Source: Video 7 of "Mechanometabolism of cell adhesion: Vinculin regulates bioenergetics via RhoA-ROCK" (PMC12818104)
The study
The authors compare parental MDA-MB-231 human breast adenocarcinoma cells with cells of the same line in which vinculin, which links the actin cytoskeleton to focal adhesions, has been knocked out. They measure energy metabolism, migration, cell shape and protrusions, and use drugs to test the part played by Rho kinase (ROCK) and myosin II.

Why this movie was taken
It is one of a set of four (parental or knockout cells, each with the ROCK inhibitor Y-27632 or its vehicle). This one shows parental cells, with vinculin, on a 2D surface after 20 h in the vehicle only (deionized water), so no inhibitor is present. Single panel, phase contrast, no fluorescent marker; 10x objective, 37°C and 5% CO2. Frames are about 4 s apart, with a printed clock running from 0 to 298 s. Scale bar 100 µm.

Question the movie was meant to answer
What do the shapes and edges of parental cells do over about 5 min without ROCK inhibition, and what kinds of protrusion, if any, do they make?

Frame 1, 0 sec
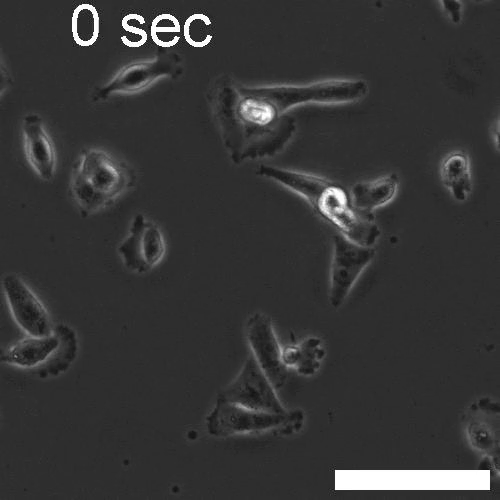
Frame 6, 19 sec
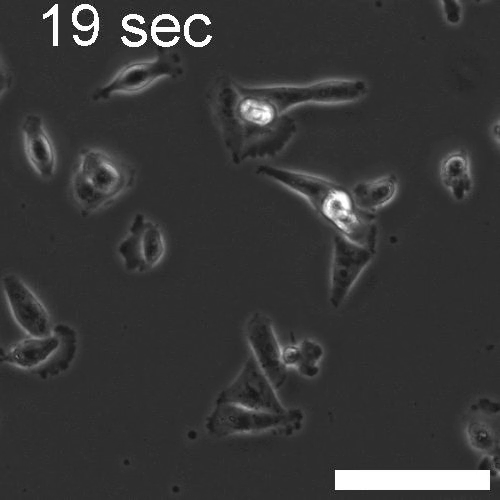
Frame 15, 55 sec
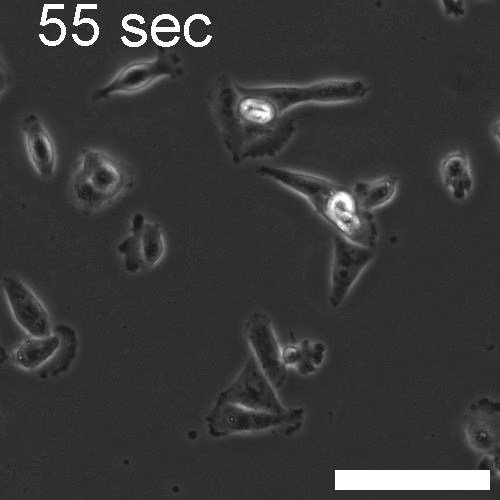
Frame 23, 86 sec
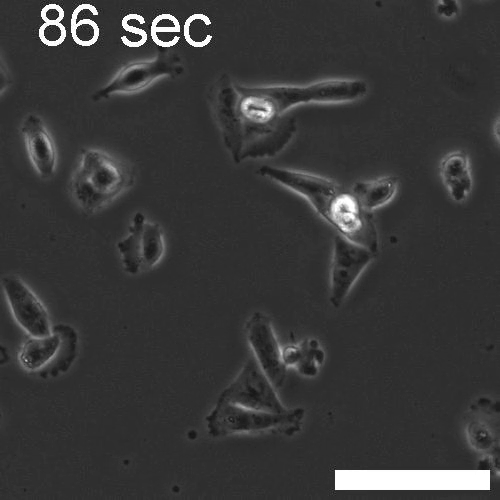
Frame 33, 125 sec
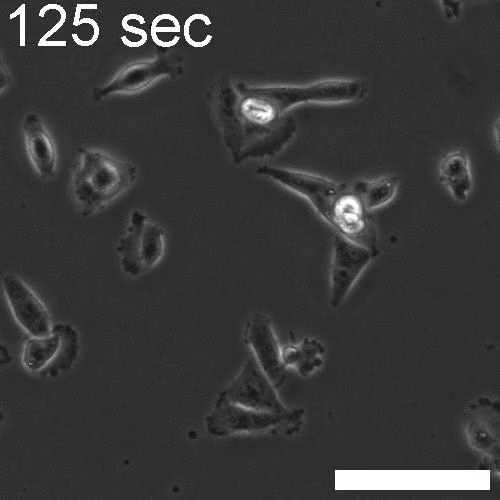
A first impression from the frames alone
A thick bright body compacts and slides through or over a static flat outline, ending as two nested lobes. The frames show a bright hooked mass with a tail at 0 s. It shortens and moves toward the broad end, mostly by about 165 s, and becomes two unequal rounded lobes, with a sharp arc around the smaller one from about 224-243 s. The long process and outer outline barely move, so this is not ordinary whole-cell crawling. Possible explanations are a rounded cell crossing spread neighbours, a cell rounding for mitosis, a large bleb against the body, or one cell entering another. From other work, classical entosis uses cadherin contacts and Rho-ROCK-myosin contraction in the invading cell. MDA-MB-231 cells have little E-cadherin, so entosis would be unexpected here, and overlap is the more likely guess.

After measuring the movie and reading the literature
Rounded body slides across a still, flat cell
In a five-minute movie of breast cancer cells, one thick, bright body shortened and slid about 9 micrometres across a flat cell outline that hardly moved, most likely a rounded cell overlapping a spread neighbour, although a single event without labels cannot show whether there are one or two cells.

What cannot be tested comes first: this is one event in one unlabelled phase-contrast movie, so whether there are one or two cells, which lies on top, and what drives the movement stay open. Of the two bright bodies on flat outlines in this movie only one moves, and 0 of 4 other movies show the same combination.

The movement itself is real. The bright body travels 8.9 µm, nearly all of it before 164 s; its rear covers 15.0 µm and its front 9.5 µm. Its long axis falls from 29.0 to 23.9 µm at constant width, while projected area first rises and then returns to within -5% to +7% of the start, so the body shortens rather than shrinks. Debris, neighbours and the flat cell's edges stay at 0 px. The constriction is present from the first frames and the arc appears somewhat before the reader's 224 s. The notch between the lobes travels with the body, which speaks against threading through a fixed opening.

I favour a rounded cell overlapping a spread neighbour, about 55%. Flat, textured cell is uncovered as the body leaves, and rounded cells against spread ones occur in the sister movie v9. The closest rival, about 28%, is a single cell shifting its own thick body within an anchored outline. A dark patch left in the process first looked like a second nucleus, but it is no darker than background, so it decides little.

A second reading of mine did not hold. The upper-left cell releases its tail on camera, rounds and brightens, and I had taken this as the model for the middle cell. Measured, its recoil peaks at 59 µm/min with a time constant of 8-11 s, against 67-89 s for the middle body. Passive recoil of that kind is therefore not the explanation; slower active retraction is possible but untested.

Entosis is unlikely, about 4%: the movement nearly stops within three minutes and there is no fixed neck, while labelled entosis took hours. Low E-cadherin is not a strong argument against it, since an E-cadherin-independent form is published. No ROCK claim is possible: one rounded body under the inhibitor is still, another moves.

The paper prints a still from this field in Fig. 3C without comment, and Figs 2-5, S2 and S3 do not plot the event. Cells passing each other and fast rear retraction are known. What is left as new is a single, ordinary-looking example; a z-stack with membrane and DNA dyes would settle it.

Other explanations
1. One cell moving its own thick body within an anchored outline, with a lobe in front: about 28%. For: never leaves the outline; dark core not a proven nucleus; slow decay. Against: brightness like fully rounded cells; flat cell unchanged behind it.
2. Two overlapping rounded cells or daughters on a flat cell: about 8%. For: similar touching pairs in v8. Against: the forward lobe arises from a thin tongue, no separation by 298 s.
3. Mitotic rounding or division: about 4%. The upper bright body has a dark bar and may be mitotic; the moving body shows no plate and translocates.
4. Entosis or other entry: about 4%. For: rounded body within a flat outline, no ROCK inhibitor. Against: the notch is carried with the body instead of staying as a fixed neck, movement nearly ends by 164 s, labelled entosis in a check took hours. Not excluded by any label.
5. Artefact of drift, focus or splicing: about 1%.

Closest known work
Nearest: PMC5161303 (opened), a model of cell collisions that cites measured walk-past of MDA-MB-231 on stripes. Same: these cells pass each other. Differs: side-by-side on stripes, simulated. Left as new: only this one example at 4 s intervals of a rounded body moving across a flat outline.
PMC6863396 (opened): RhoA-ROCK rapid rear retraction; 3D matrix or stiffness gradient, no overlap.
PMC10881163 (opened): states abrupt tail retractions in fibroblasts.
PMC8491951 (opened): MDA-MB-231 doublets rotate for hours, side by side.
PMC5505699 (opened): adherent mitotic entosis in MCF7 and HCT116; MDA-MB-231 not in the passages returned.
PMC10787830 (opened): E-cadherin-independent, ROCK-dependent entosis, internalised 21 h after contact in the gallery; weakens the reader's E-cadherin argument.

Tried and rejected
Passive tail recoil with the kinetics of the upper-left cell: rejected, tau 8-11 s against 67-89 s. Dark core as a second nucleus: not supported by its intensity. Volume or area loss: not shown. Fixed-neck passage: rejected by notch tracking. Drift and splices: absent. Mis-seeded process tracks of a check and the missed crop of a check were redone. Entries at (410,469) and (412,469) in a check are scale-bar artefacts. ROCK dependence: 1 still body in v9 and 1 moving in v10, undecided. Searches 20, 22, 25, 26, 31, 32 and 38 gave no matching MDA-MB-231 cell-in-cell or crawl-over report; a keyword search that finds nothing is weak evidence.

